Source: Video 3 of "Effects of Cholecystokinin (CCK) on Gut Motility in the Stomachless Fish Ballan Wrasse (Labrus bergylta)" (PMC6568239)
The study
The authors remove the whole intestine from juvenile ballan wrasse, mount it in aerated Ringer's solution at 14°C, film it against a backlight, and measure its diameter along its length over time, with and without the hormone CCK and CCK-receptor blockers.

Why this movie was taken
It is one of four examples (Videos 2-5) of motility in empty intestines, for the general description of gut movements. No drug is mentioned for it. Bottom: the intestine, unstained, oral end left, anal end with attached skin right, a thread at each end. Top: the grey-scale spatio-temporal map made from the video; horizontal is position along the gut (S1 anterior bulbous, S2 and S3 the middle intestine, S4 hindgut), vertical is time, black smallest and white largest diameter. Map labels run from 0 to 400, apparently seconds; the map's exact alignment with each frame is unsure. Played 30 times faster than real; no scale bar visible.

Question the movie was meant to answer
What movements does the empty intestine make, where along its length, and do they stay in place or travel?

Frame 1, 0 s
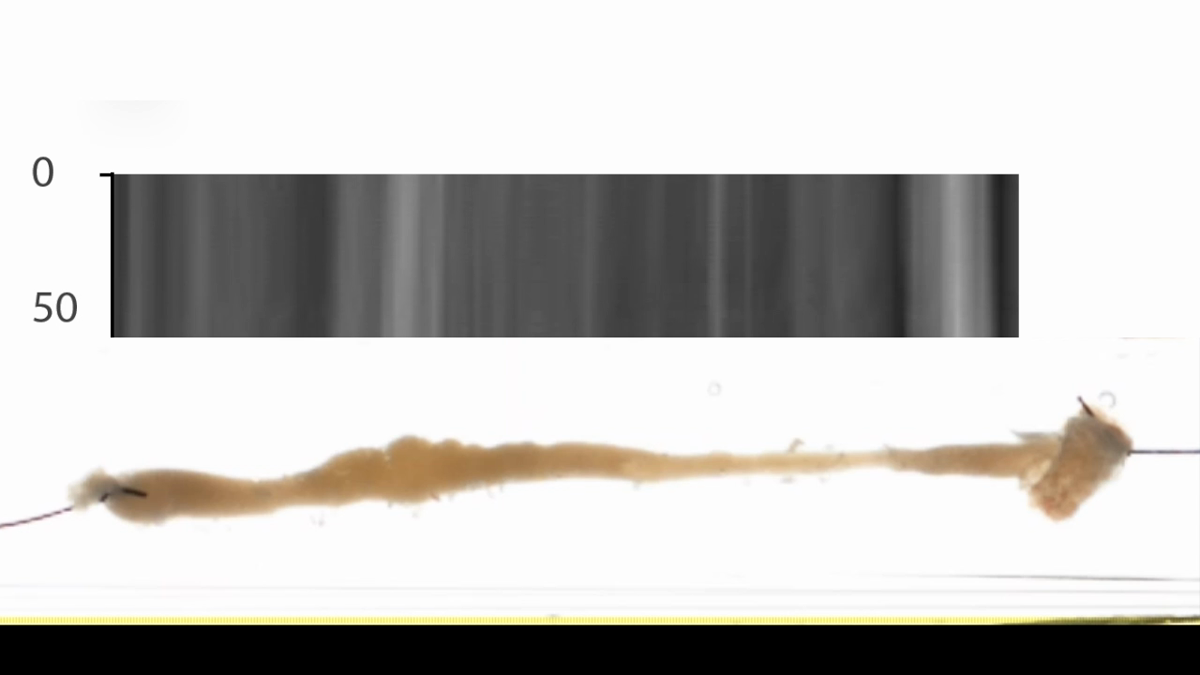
The ballan wrasse has no stomach, so its intestine must receive, mix, digest and move food onward by itself. In fish guts generally, circular muscle narrows the tube and longitudinal muscle shortens it. Pacemaker cells resembling interstitial cells of Cajal probably set slow rhythms in this muscle, while enteric neurons coordinate squeezing and relaxation. Here the gut is cut off from brain and circulation and has no meal stretching it, so any muscular movement must arise within its wall, although the two threads and the bath could still shift it passively. The experiment asks whether contractions stay in place, which would mix contents, or travel, which would carry them toward either end.

At present the intestine looks quiet but not uniformly slack. It is broadest and lobed in the anterior part beyond a slimmer neck, tapers to a thin tube in the posterior middle intestine, and widens again in the hindgut past a narrow junction. These differences may combine regional anatomy with sustained muscle tone; one image cannot separate them. The roughly 60 s of map visible carries mostly straight, continuous bands, so each region nearly holds its diameter and no clear wave travels. The narrow zone before the hindgut darkens and shifts slightly analward, perhaps a slow tightening or mere tissue drift.

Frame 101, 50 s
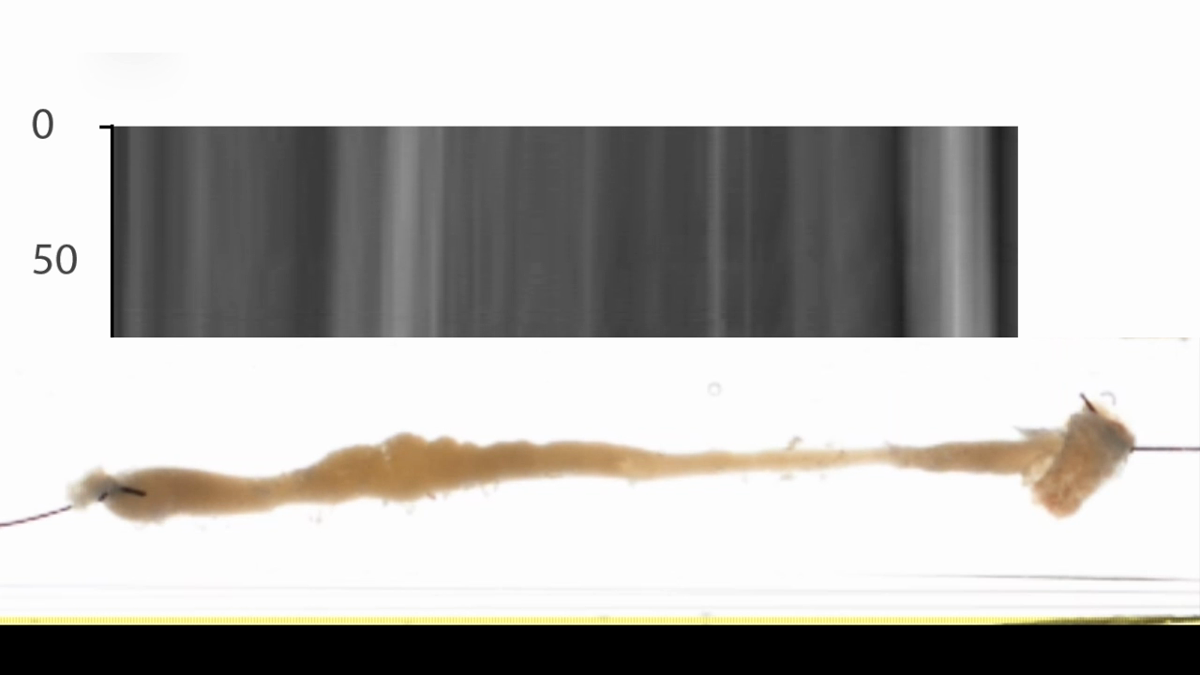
The intestine stays quiescent: no ring of circular muscle closes, and no constriction travels toward either end. Each region keeps almost the same width, and the map's bands continue nearly straight as the record reaches about 75-80 s. The wall is probably holding a steady tone. Any pacemaker activity here is either too weak to bring the muscle to contraction or organised into bouts, with this interval falling between them. Outline alone cannot show electrical activity or very small contractions.

What does change is the distribution of length. The bulge and the front of the middle intestine creep toward the mouth while the tied oral tip hardly moves, so the anterior segment shortens by about 1%. The hindgut and its attached skin edge analward, so the thin posterior middle intestine lengthens by about 2-3%. The movement is slow and smooth, with no twitch. Longitudinal muscle gaining a little tone in front and losing it behind would produce this, but so would a slack tube settling between its threads. The bulge's lobes keep their width, so there is no sign of local circular activity there.

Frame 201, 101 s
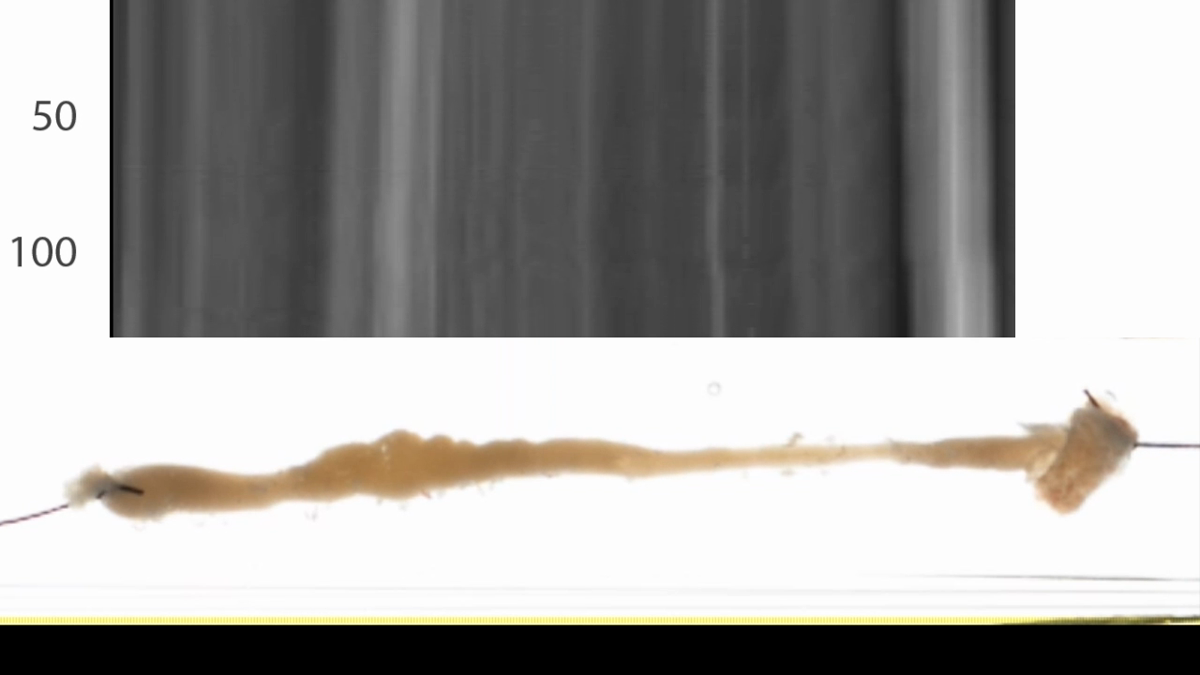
The intestine still makes no visible circular contraction, but its posterior part is slowly lengthening. The anterior bulge has crept further toward the mouth while the narrow posterior tube and hindgut have moved slightly toward the anus, so the thin posterior middle intestine has gained another 2% or so and the whole gut about half a percent. The map agrees: anterior bands lean orally and hindgut bands lean anally. Near label 100, the thin band in the middle intestine and the hindgut bands step analward almost together, without the delay along the gut expected of a travelling ring.

This looks like a change in length, not in circular muscle. Longitudinal muscle may be losing tone, letting the gut extend, or thread tension may be stretching the wall passively; outline cannot separate these. Regional widths barely change, so the lobes and narrow segments persist as anatomy or steady tone.

The anterior neck makes one faint sideways movement of its own, rising around 90 s and then beginning to sink while the tied tip stays put. It is only a small fraction of the neck's width and a single event, so it could be weak muscle shortening or slack tissue shifting.

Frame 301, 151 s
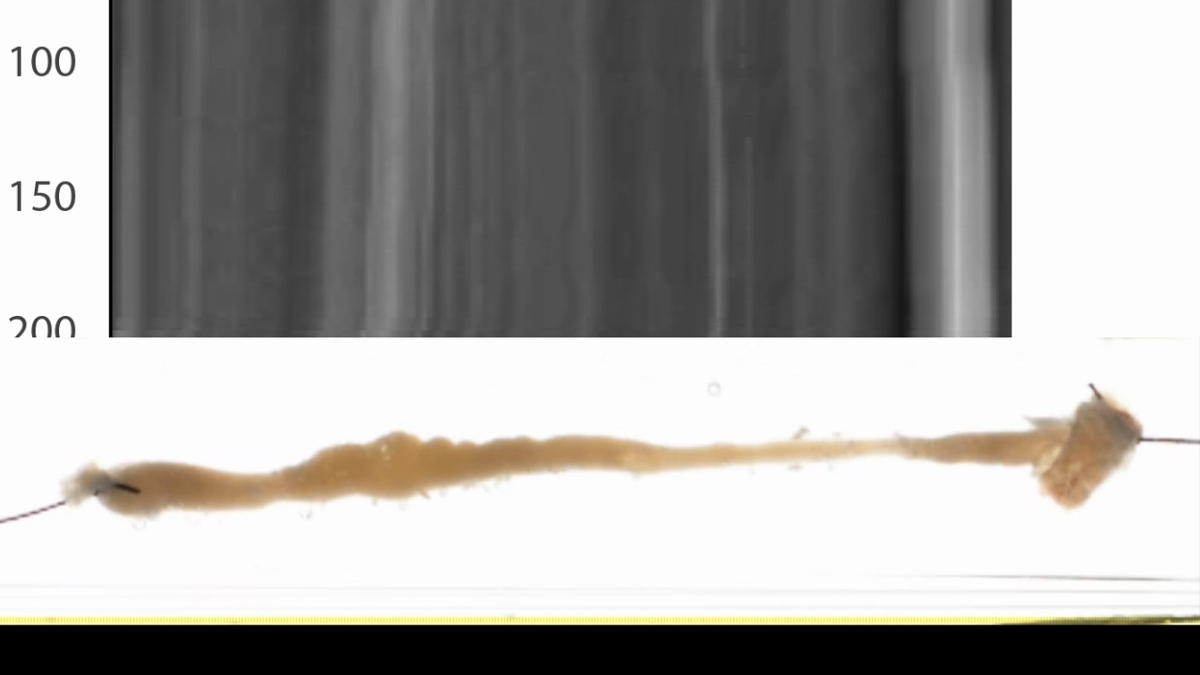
The intestine continues to lengthen, and the stretch now reaches the back of the bulge and the front of the middle intestine. Between about 95 and 125 s the middle and posterior gut shift analward together by a small step while the bulge keeps creeping toward the mouth, so the wall between them gains about 5% in length. End to end the gut gains roughly another percent. The stretched part thins by only a few per cent and no ring closes, so this is a length change without circular contraction. Longitudinal muscle relaxation or passive creep under thread tension would both explain it.

The anterior neck shifts sideways again, sinking until about 117 s, rising to about 131 s and sinking once more by 150 s. Each excursion is about a tenth of the neck's width or less. The oral tip and anal skin do not sway with it. Spontaneous, weak shortening of longitudinal muscle on one side of the anterior wall would bend the tube this way, though a bath current acting on slack tissue could do the same.

The anterior map's faint, nearly horizontal mark near label 120 falls when the neck moves, so it probably records that displacement rather than a squeeze. There is still no wave that could carry contents.

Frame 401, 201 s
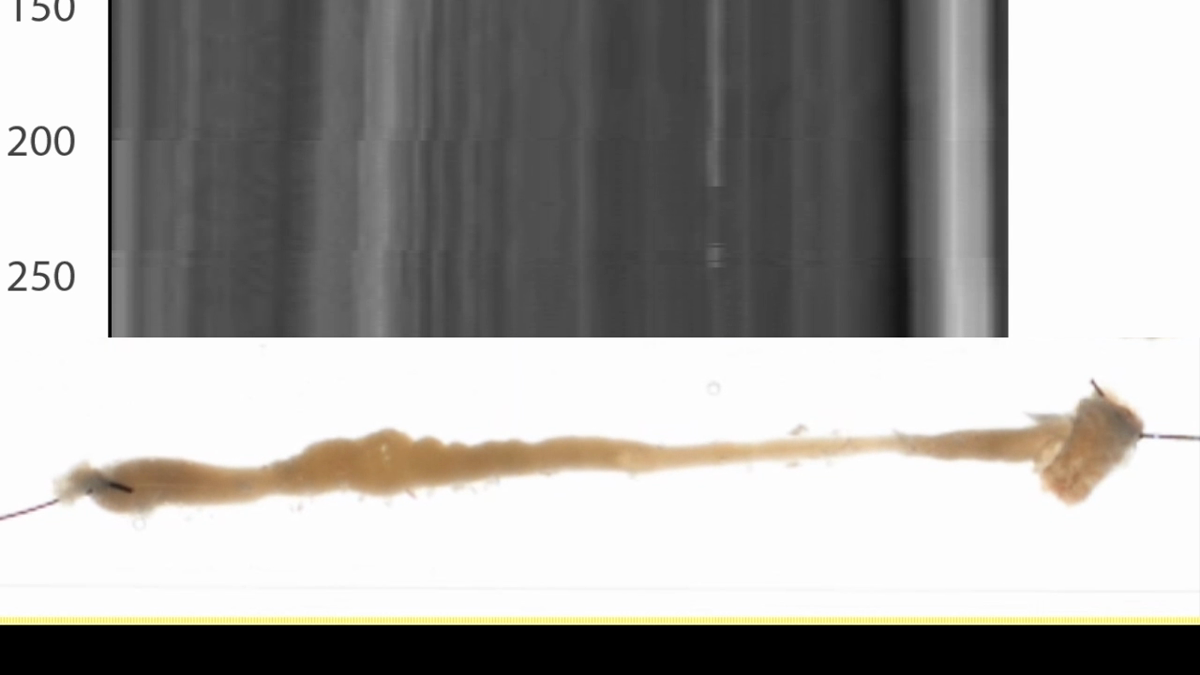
The anterior neck is now swaying more clearly: it rises to about 168 s, sinks by about 190 s and then rises again, roughly 35-40 s after its previous peak. The sway is about a tenth of the tube's width, and its timing is regular enough to suggest a slow rhythm in the anterior wall. The neck and bulge move sideways without closing, so weak longitudinal muscle bending the tube fits better than a circular ring; passive swaying in the bath remains possible. No constriction travels.

At 198-199 s the whole preparation is jolted and the front of the gut jumps toward the mouth. The displacement is similar from the oral tip to the bulge, smaller along the thin tube and almost nil at the anal skin. That graded stretch is what an elastic tube does when its oral thread is pulled; muscle need not act. The map's anterior bands jump at label 200 for this reason, so its labels appear to run on the recording's own time.

Slow lengthening continues apart from this tug, which supplies about half of the interval's gain. The thin bright mid-intestinal band, which vanishes in the newest map near label 215, is probably a tag of tissue or debris dropping out of edge detection.

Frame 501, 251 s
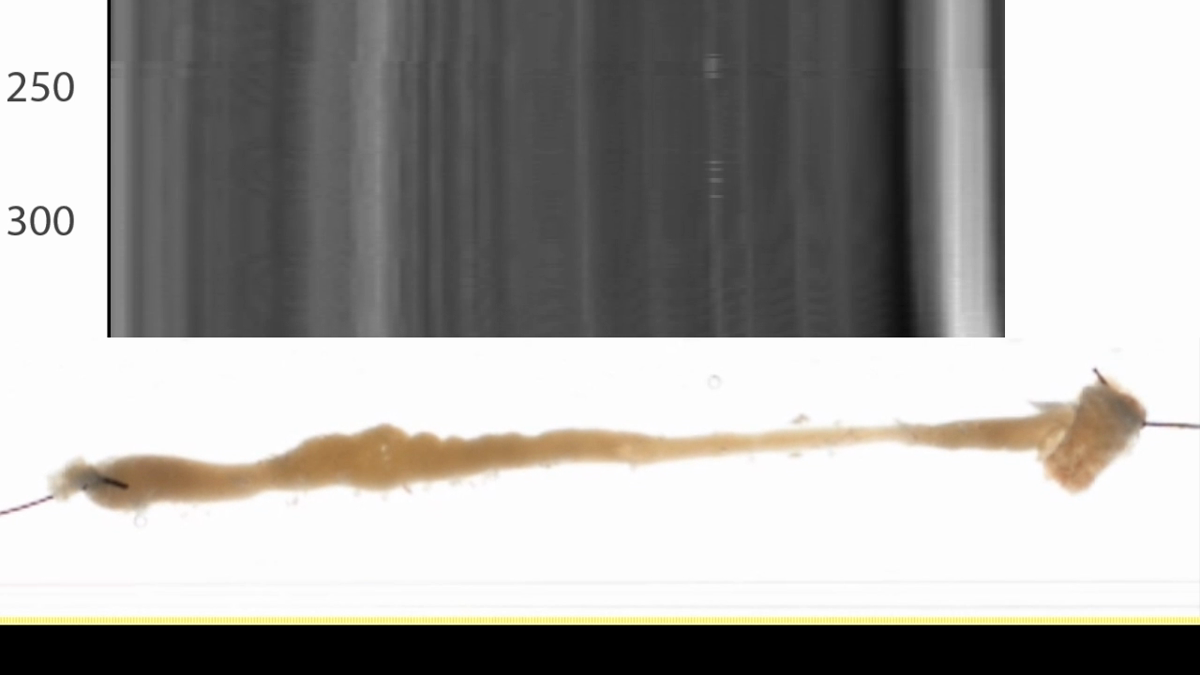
The anterior part of the intestine keeps swaying rhythmically. Its neck is high near 205 s, low near 226-228 s and rising again by about 240 s, a larger excursion than before, about a sixth of the tube's width. The bulge swings with it, while the thin posterior tube does not join in. This localisation and repetition favour a slow rhythm in the wall of the anterior segment, probably acting through longitudinal muscle because no ring of circular muscle closes. A movement that stays in place could stir fluid but would not transport it.

At about 242 s the whole field jumps, including a bubble in the bath, and partly settles by 247 s; the oral end is left slightly nearer the mouth. This is handling or bath movement, not contraction. The map's anterior jump at label 240 marks the same event, as the one at label 200 marked the earlier tug. The map therefore runs on the recording's clock, and the faint repeated ripples it already shows in the middle intestine from about label 300 belong to a time not yet reached in the gut itself. They cannot be counted as activity now.

The front of the middle intestine stays stretched, and gradual lengthening continues at both ends.

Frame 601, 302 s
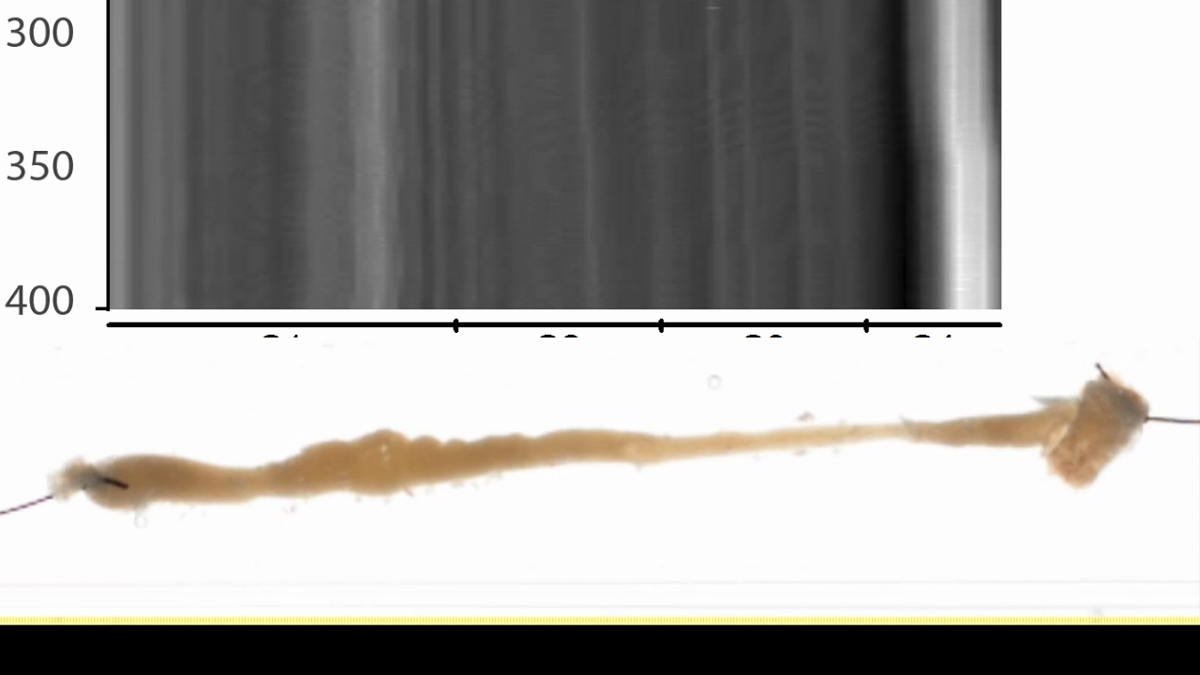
The anterior segment is now plainly rhythmic: its neck sinks to about 266 s, rises to about 283 s and sinks again toward 305 s, a cycle of roughly 38 s. Each swing covers about a quarter of the neck's width, with neck and bulge moving almost together, so the movement stays in place rather than travelling. Widths change by only a few per cent, too little for a ring of circular muscle closing. Longitudinal muscle probably shortens one side of the wall in time with a slow pacemaker. In two other empty wrasse guts of this study, anterior contractions recur at about the same interval, which makes a chance bath current less likely, although it is not excluded. In rat duodenum, such pendular contractions mix fluid mainly near the wall (PMC3991651).

The middle intestine shows no contraction. The map ahead carries one bout of ripples from about labels 310 to 345, most reaching anal sites first. Their spacing is not constant: it shortens from about 8 s at the front of S2 to about 4 s near S4. A single pacemaker driving the region would give one frequency, so this is already awkward for slow waves.

Lengthening slows, with the oral end still and the hindgut edging slightly analward.

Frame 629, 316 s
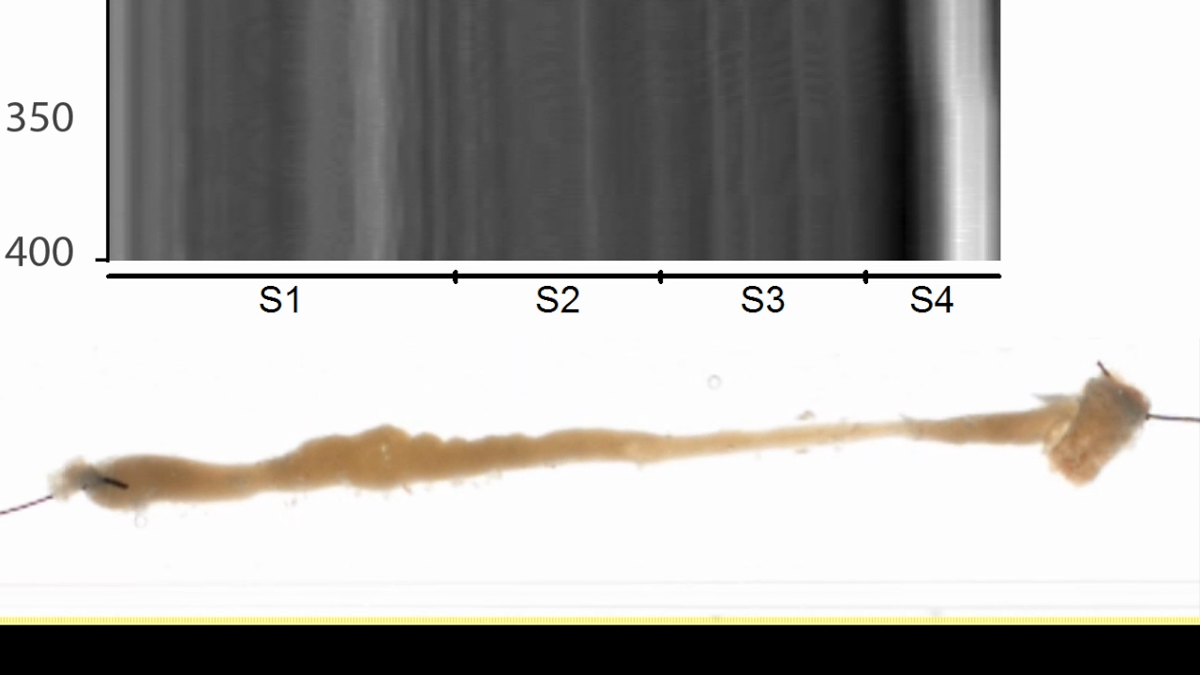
The anterior neck has passed its lowest point near 305 s and is rising again, with the bulge following, while the tied oral tip stays still. This continues the slow anterior rhythm: the tube bends sideways with little change of width, as weak one-sided longitudinal shortening would make it do. It is too regular to be read simply as slack tissue wandering between its threads, though outline alone cannot prove that muscle drives it. No ring of circular muscle closes and no constriction travels.

The posterior half is beginning to move independently. The hindgut and skin rise slightly and edge analward a little faster than before, so lengthening has not stopped. Rise increases steadily toward the anal end, which fits the anal attachment carrying the tissue rather than a local contraction.

The ripples in S3 look slightly arched rather than simply slanted. Most of each ripple reaches anal sites first, but close to S4 some bend the other way. They lie at the map times when the posterior gut is starting to rise, so shifting edges become a serious alternative to a retrograde wave. The narrowest zone, mostly within oral S4, persists as anatomy or sustained tone.

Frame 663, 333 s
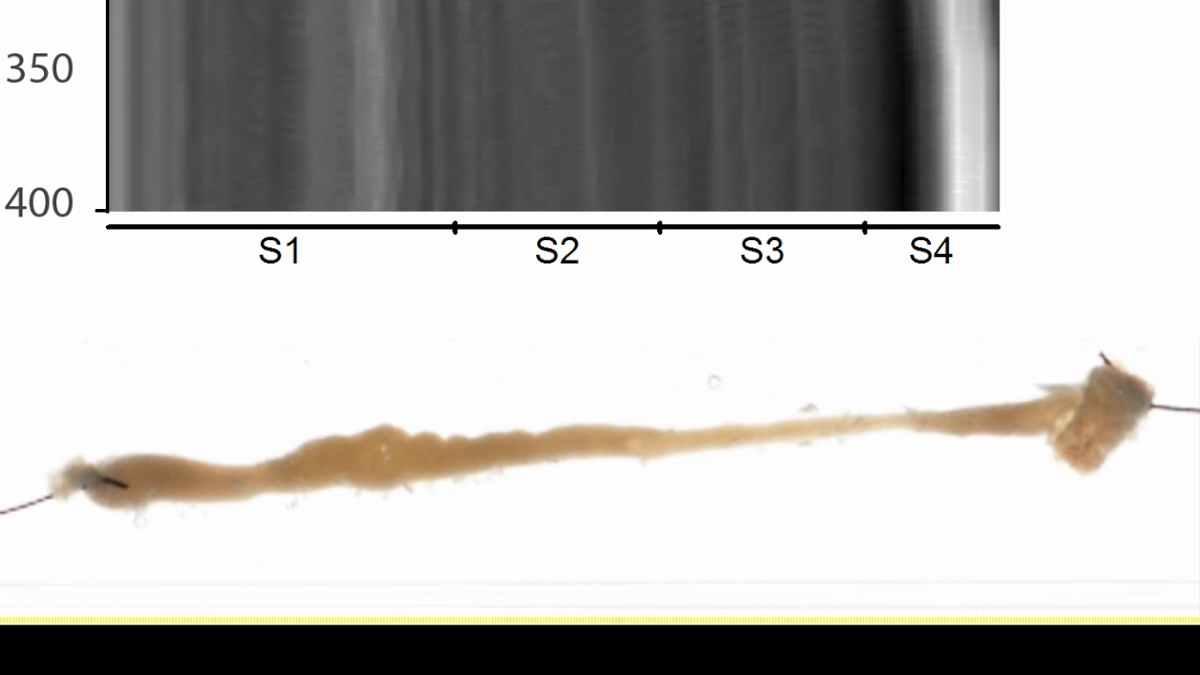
The posterior half of the intestine is being lifted and drawn out. The skin, hindgut and thin posterior tube rise steadily from about 320 s and edge analward, the anal end moving most, while the oral tip and a bubble in the bath stay still. This swing about the oral side, with no narrowing, suggests the anal thread or its support is shifting the tissue; longitudinal muscle losing tone could add to the small extension.

This lift explains the map's S2-S3 ripples. The map runs on the recording's clock, and the bout at labels 310-345 spans the onset and fast part of the lift. Sites that rise faster have more closely spaced ripples, from about 8 s in S2 to 4 s near S4, and the tube rises by nearly the same distance for each ripple all along. A sloping edge crossing camera pixels behaves exactly so, and reaches anal sites first when the anal end is higher and rising. The ripples are therefore almost certainly optical fringes, not slow-wave contractions or an S3 pacemaker.

The anterior rhythm persists independently: the neck peaks near 324 s and is sinking again by 333 s, with no ring closing.

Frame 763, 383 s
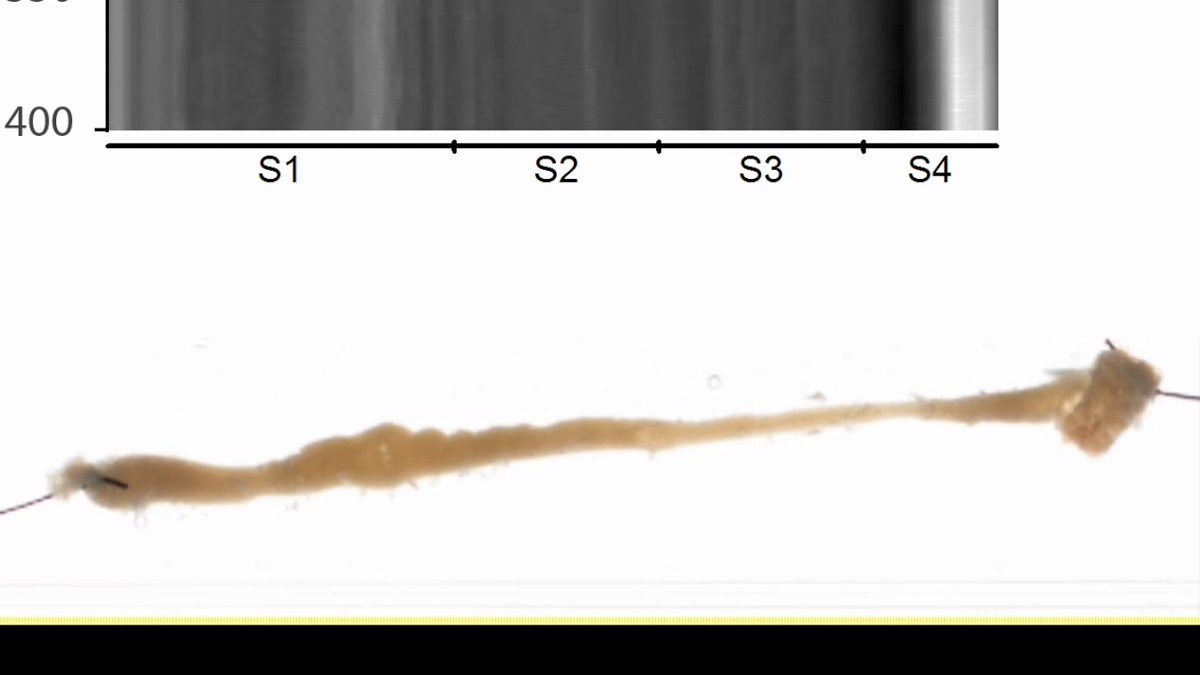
The anterior segment keeps its slow rhythm while the posterior half is passively lifted. The neck is low near 343 s, high near 362 s and low again near 382 s, a cycle of 38-39 s and about a quarter of the neck's width, with the bulge following and the oral tip still. Its period has not changed although tension on the posterior gut has, as expected of a pacemaker within the wall rather than of a tube swaying at a rate set by its threads. The bending probably reflects longitudinal muscle, since no ring of circular muscle closes and no indentation travels.

The posterior lift is fastest until about 350 s and then creeps. The skin and posterior middle intestine shift analward while the oral end stays put, so the gut gains nearly 1% in length. A quick rise followed by creep is what a viscoelastic wall would do when its anal thread moves. Gradual loss of longitudinal tone could add to it, but nothing here requires active muscle.

The map's S2-S3 ripples cease as the fast lift ends, which again fits moving edges. The display's slower scrolling does not matter to this match, because the labels themselves follow the recording.

